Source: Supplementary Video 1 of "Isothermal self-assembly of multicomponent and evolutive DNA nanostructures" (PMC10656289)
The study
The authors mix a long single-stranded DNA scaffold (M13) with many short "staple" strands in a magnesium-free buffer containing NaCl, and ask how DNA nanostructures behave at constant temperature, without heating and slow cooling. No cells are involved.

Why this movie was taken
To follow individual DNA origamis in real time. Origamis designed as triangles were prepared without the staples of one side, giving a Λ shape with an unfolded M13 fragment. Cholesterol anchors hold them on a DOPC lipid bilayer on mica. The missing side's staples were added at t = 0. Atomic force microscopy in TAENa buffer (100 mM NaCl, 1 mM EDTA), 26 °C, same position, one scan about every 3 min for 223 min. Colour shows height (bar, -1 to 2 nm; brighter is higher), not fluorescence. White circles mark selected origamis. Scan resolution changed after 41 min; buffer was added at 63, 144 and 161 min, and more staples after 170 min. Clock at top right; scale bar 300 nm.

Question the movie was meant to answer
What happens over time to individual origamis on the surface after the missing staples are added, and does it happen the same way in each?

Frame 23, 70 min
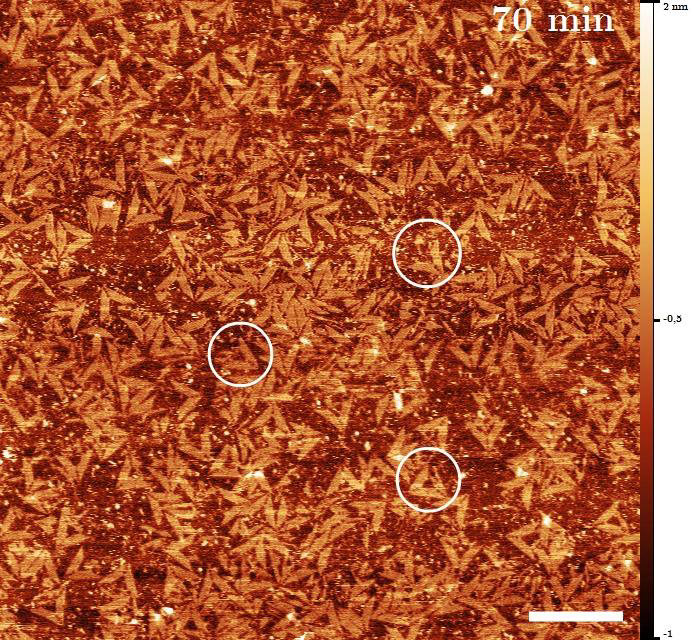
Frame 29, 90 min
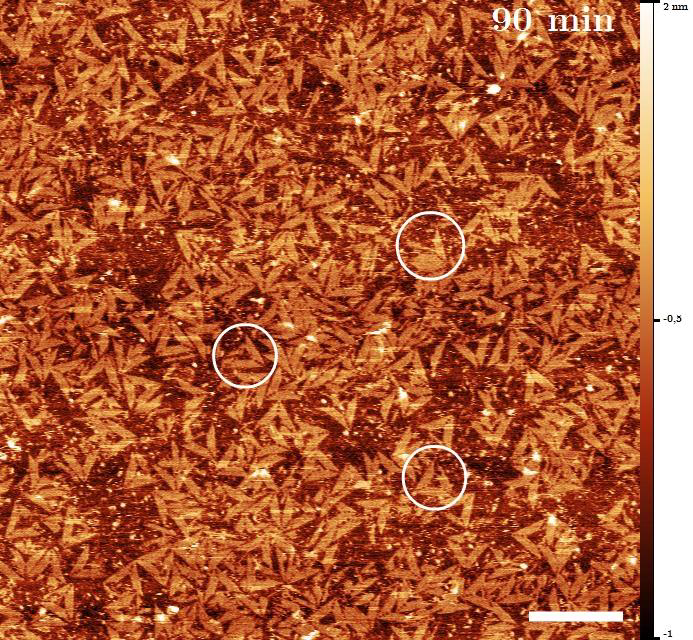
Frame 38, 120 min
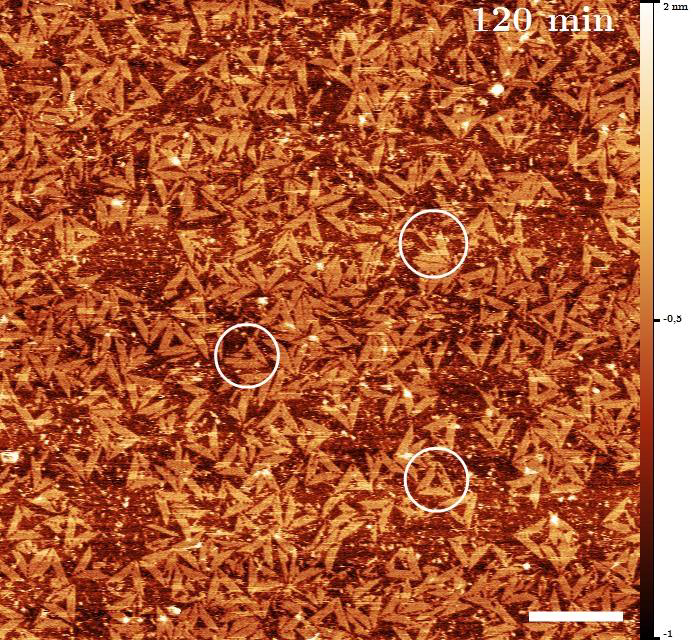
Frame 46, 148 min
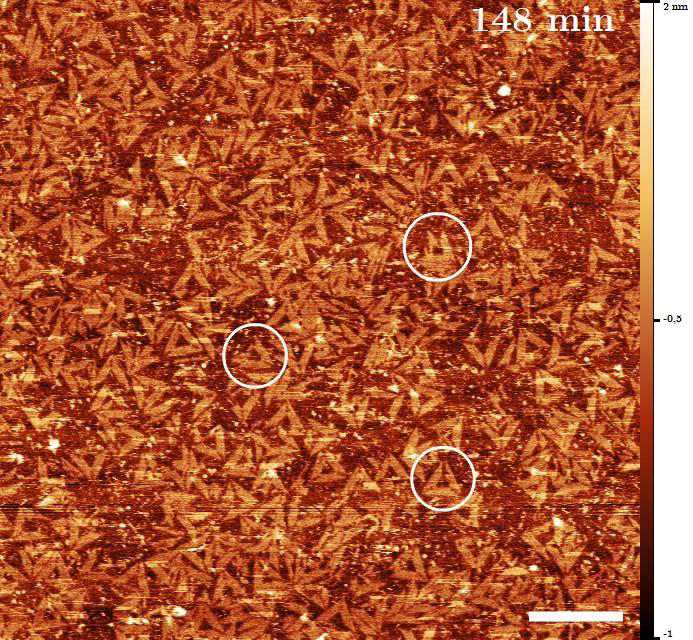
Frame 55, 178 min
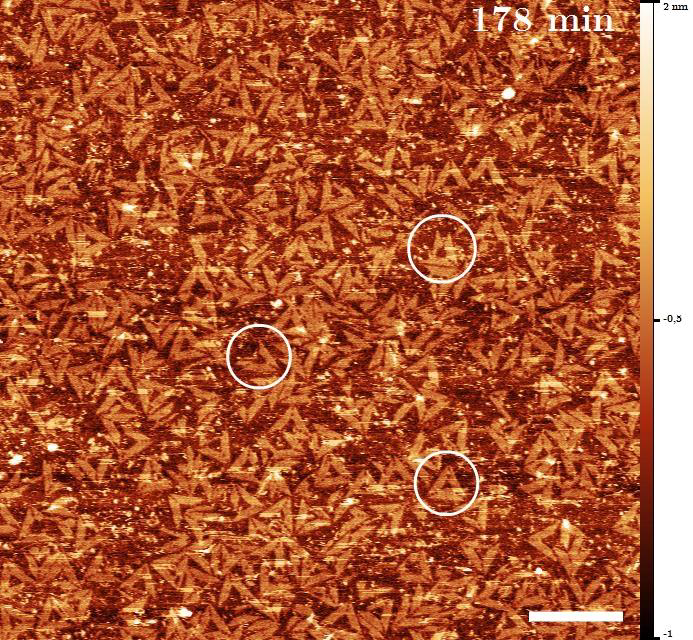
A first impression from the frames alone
An enclosed but misplaced third side opens, and a tip-to-tip side then replaces it at constant temperature. Frames: strips splay past one arm and meet the other short of its tip around a small hole from about 70-80 to 171 min. The stub fades at 175-178 min, most scans show an open gap until 199 min, and a full side with a sharp hole is present from 202 to 223 min. Established: staples can exchange by strand displacement, and pairing is more reversible in monovalent salt. Inference: the molecule left a kinetic trap by partly undoing a wrong fold, rather than adding staples steadily to a correct one. A local loss of structure on the way to the target would be single-molecule error correction at 26 °C. The 175-199 min scans are noisy, and fresh staples arrived after 170 min, so spontaneous and staple-driven opening cannot be separated.

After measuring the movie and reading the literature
A half-built DNA side opens before finishing
One of 24 tracked DNA triangles on a membrane clearly lost sight of the thin, partial third side it had carried for over 90 minutes, looked mostly open for about 20 minutes, and then showed a full third side within one scan; whether the strip came apart or only moved out of view is untested.

First, the limits. The decisive tests (raw trace and retrace heights, no second staple addition, an anchored third side) cannot be run on this movie, and the clear event is 1 of 24 traced sites, picked before counting.

The movie asks how a Λ-shaped origami grows its missing side. The left circled molecule is origami C of Fig. 4. With every scan aligned on the two pre-folded arms, a narrow strip bridges them from about 70 to 171 min and encloses a triangular hole. Closure, with arms as 1, is about 0.5 early in averaged images, 0.75 at 151-171 min, 0.28 then 0.23 up to 199 min, 0.56 at 202-205 min and 0.95 at 209-223 min. The upper stub goes first, then the middle strip. At 202 min a full-width side is there.

Origamis B and D stay closed in the same scans, so general blur is not the cause. C has the largest drop and rebound of the 24 sites. Against this, an automatic rule over the longer trace finds C at two of three cut-offs and also two weak dips, at sites 3 and 12, in the same noisy period. C dips in earlier single scans, one scan in the gap looks partly closed, and mean strip height shows no significant loss.

It is probably one molecule. Bulk-folded triangles do land here, but the arms keep their pose through the closing scan and a tall blob keeps its place beside them. A drop in alignment at that scan keeps replacement possible.

The interpretation is weaker. The early hole overlaps the final one at 0.80-0.89: the first side looks incomplete and splayed, not shown to be misplaced. The third side has no cholesterol anchor, so a partial strip could lift or swing without coming apart; B and D, with fuller sides, do not test that. Buffer at 161 min, staples after 170 min and chance cannot be separated.

The paper puts C on an inside-to-outside route and says in general that staple exchange frees traps. Fig. 4c jumps from 149 to 237 min. Simulations already allow dissociation of misbound staples, and late staple uptake is known. What is left as new is the open stage of one molecule. My search covered titles and abstracts of open papers only.

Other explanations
1. The strip became mobile or lifted and was badly imaged, without coming apart (about 33%). For: all four cholesterols are on sides B and C, none on A (Supplementary Fig. 19); strips run nearly along the scan lines; the scans are noisy, 58 looks partly closed, and sites 3 and 12 dip in the same period. Against: B, D and the well-closed sites stay closed, but those have complete sides, so they do not control for a loose strip.
2. A bulk-folded triangle replaced the molecule between 199 and 202 min (about 10%). For: such triangles adsorb; closure is abrupt; alignment falls at frame 62. Against: arm pose and blob persist.
3. The early strips were a neighbour's or loose DNA (about 10%). Against: they stayed with C through its drift for about 30 scans.
4. Pure noise (about 2%). Against: averaged groups and controls.

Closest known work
Nearest: PMC10656289 (source, opened): same molecule and same general idea (trap escape by staple exchange; whole-shape change by strand displacement). Left as new: the transient open stage of C, neither described nor plotted there.
PMC11001925 (opened at search passages): folding simulations with reversible binding, so mis-bound species can dissociate, and metastable traps; no single-molecule AFM.
PMC7986372 (opened at search passages): missing staples taken up by existing origami, AFM snapshots of populations after warming; no time course of one molecule.
PMC9479157, PMC12696799, PMC9268156, PMC4560778 (search listings only, not opened): nucleation or cooperativity in folding; lattice assembly on bilayers.

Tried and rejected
- Off-centre triangle mask and side mask; remade in a check.
- Mean strip height per frame: no significant loss.
- Full-field search at the wrong scale; rescaled to 0.64 it recovers C at 0.93-0.94.
- First tracking of D failed; repeated from the right start in a check.
- 'No other site reopens': withdrawn. The longer trace gives weak dips at sites 3 and 12. Sites 10 and 15 have open runs as long as C's, 6 scans, but no stable closed stage before, and 22 opens from about frame 41 with only partial recovery.
- Blob position from clipped heights could have been the new side itself; rechecked unclipped.

